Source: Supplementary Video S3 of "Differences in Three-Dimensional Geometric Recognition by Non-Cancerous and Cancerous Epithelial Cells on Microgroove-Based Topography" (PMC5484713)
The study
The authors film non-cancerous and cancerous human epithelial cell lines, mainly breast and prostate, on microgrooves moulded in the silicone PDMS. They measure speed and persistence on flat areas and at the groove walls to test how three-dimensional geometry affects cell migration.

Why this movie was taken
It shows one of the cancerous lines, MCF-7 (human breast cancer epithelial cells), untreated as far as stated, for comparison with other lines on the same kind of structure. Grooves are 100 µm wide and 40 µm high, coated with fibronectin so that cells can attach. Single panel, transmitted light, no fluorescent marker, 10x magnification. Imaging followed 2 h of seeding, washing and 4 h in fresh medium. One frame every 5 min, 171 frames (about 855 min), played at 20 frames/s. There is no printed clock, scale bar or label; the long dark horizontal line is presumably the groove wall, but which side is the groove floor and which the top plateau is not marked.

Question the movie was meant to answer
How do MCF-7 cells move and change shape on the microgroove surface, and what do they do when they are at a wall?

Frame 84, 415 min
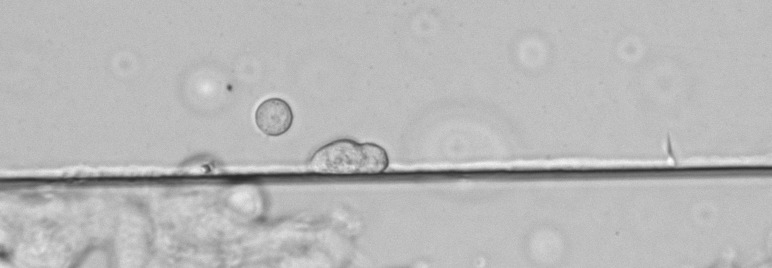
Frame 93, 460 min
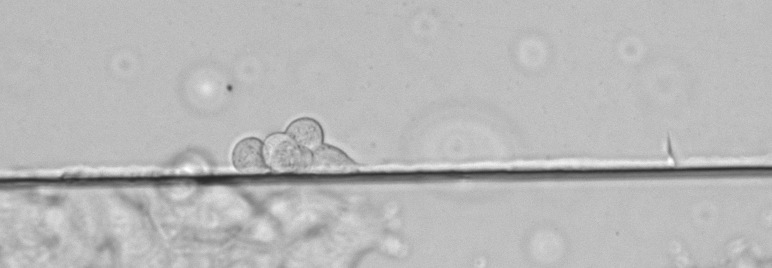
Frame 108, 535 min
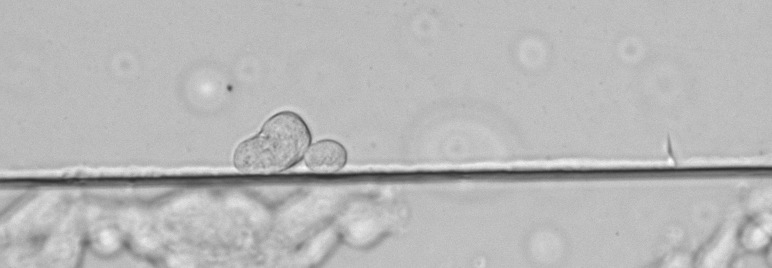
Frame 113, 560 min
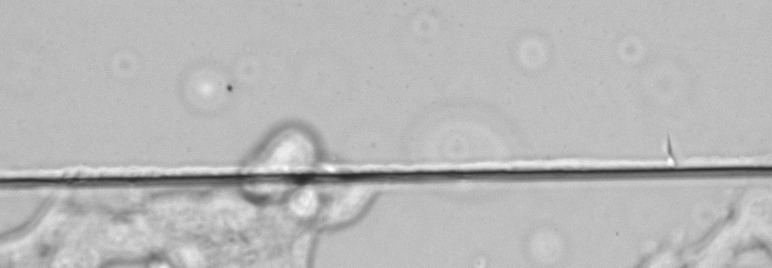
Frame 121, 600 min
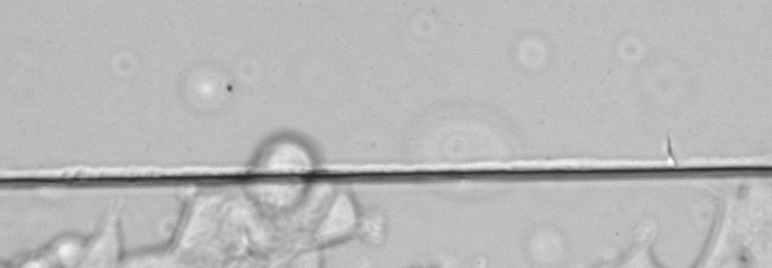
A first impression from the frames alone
The aggregate changes height as a unit and comes to straddle the edge within about 25 min. Seen: the aggregate is sharp beside the wall at 535 min. By 555-560 min it has a bright core and dark halo and overlies the edge line, while fixed marks and the spike remain sharp. Rounded group cells across the wall have the same bright-core, dark-halo look, which supports a similar height. Single wall cells had crawled along this wall for nine hours without a clear crossing. Inference: the cells may have been hoisted by the plateau group through cell-cell contacts, may have climbed together, or may have overtopped the step because the pile was tall. Fluid lift of a barely held mass remains possible.

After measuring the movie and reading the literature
A clump of cancer cells mounts a wall
In one event, a compact clump of breast cancer cells at the foot of a 40-micrometre wall lost floor focus and came to lie across the edge within about 15 minutes, one lobe about one frame ahead of the rest; what moved it is untested.

First, the limits: this is one aggregate crossing once in one MCF-7 movie, at a single focal plane. No test of flow, junctions, contractility or dependence on neighbours can be made on it, so the cause is open.

At 535 min a small, smooth-edged aggregate sits sharp at the wall. Wall cells and a floor cell had met, rounded, apparently divided (475-485 min) and compacted (505-510 min). Fifteen minutes after its last fully sharp frame (540 min) it is a bright, dark-haloed mass lying across the edge.

The optical change is real. Edge gradient is 24.2 at 540 min, 14.7 at 545, 8.4 at 550 and 6.5 at 560, and interior detail falls too, while the spike, wall and background stay sharp and still. Brightness averaged over the whole mask does not rise, since it includes the halo; only hand-placed spots show the bright core.

Two details change the first reading. The small right lobe brightens about one frame before the main mass, so the aggregate is not strictly a unit; interior blur reaches both lobes together at 550. And the state is not final: by 750-770 min sharp, flattened cells lie along the wall.

That the change is upward is inferred. One PC3 and one RWPE2 cell pass from sharp at the wall foot to bright and dark-rimmed across it, the event drawn as climbing in Fig 1c. Defocus alone is not crossing: one of four wall cells at the start was haloed for 70 min, then sharp, and did not cross.

The simplest account is known climbing, here by a cohesive group. Help from the plateau group is plausible, since its cells abut the landing site, but no bridge is resolved. Passive lift fits less well, because the mass stays put and no background object appears, but no loose cell was in view to exclude it.

The paper reports that its cancerous lines climb, names MCF-7 slowest, cites this video, and shows an MCF-7 cluster at the wall, not crossing, in Fig 4a. Figs 2-3 and the supplementary figure images were not opened (no calls left). In what I read it describes lamellipodia reaching over walls, not a group crossing. The later groove paper and the barrier study, read in part, do not describe one. What is left as new is small: one aggregate, one crossing, one leading lobe, mechanism untested.

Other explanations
(a) Hoisting by the plateau group through cell-cell contact, alone or after the lead lobe arrives (about 0.25). For: group cells abut the edge below the aggregate before the rise; an elongated plateau cell turns towards the wall at 550 and lies beside the lead lobe's landing site at 555, by eye. Against: no bridge is resolved, and overlap in projection is not contact. Not tested.
(b) Passive lift of a barely attached rounded mass (about 0.15). For: it had rounded and moved up to about 24 px per frame beforehand. Against: the lobes change in sequence, the mass does not drift off, and no new background object appears in frames 106-116. Weak, as no loose floor cell or bead is in view. Not excluded.
(c) Tall pile overtopping the edge (about 0.07). For: compaction at 505-510 min. Against: the small lobe goes first.
(d) Focus change, drift or splice: excluded by a check.
(e) Reversed polarity, a fall from plateau to floor (about 0.03). In S4 and S5 cells that crossed from the in-focus side look bright and dark-haloed, as in Fig 1c; polarity is not marked in the main movie.

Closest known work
Nearest opened: PMC5484713 (source): same movie and line, climbing reported per line. Left as new: that one multicellular aggregate crosses, with a lobe about one frame ahead, and partly returns.
PMC7145876 (one section read; keyword search gave no match): MCF7 motility unchanged by wall angle; no aggregate crossing in that section.
PMC8924172 (keyword passages): MC3T3 cells climbing 1-25 µm barriers, scored as cells; lower walls, no clusters.
PMC10483614 (keyword passages): cancer clusters coalesce by actin-rich protrusions with myosin II in 3D; no step.
PMC4514802 and PMC3504005: abstracts only.

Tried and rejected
Focus change, drift or splice: rejected. Whole-mask core brightness shows no rise and was not used as support; the a check mask included the wall line and was dropped. The a check 'dot' box is not a control, because the aggregate passed through it. Speed comparison with PC3 and RWPE2 is withdrawn: one cell each, and S4 decodes to 63 frames against 71 stated (S7 to 156 against 161, S8 to 133 against 130), so frame times there are uncertain. MCF-10A as a clean negative is withdrawn: only 7 sampled frames, and some of its wall cells also look haloed. Six searches (titles and abstracts) returned no collective step crossing by a tumour aggregate; this is not proof of absence.

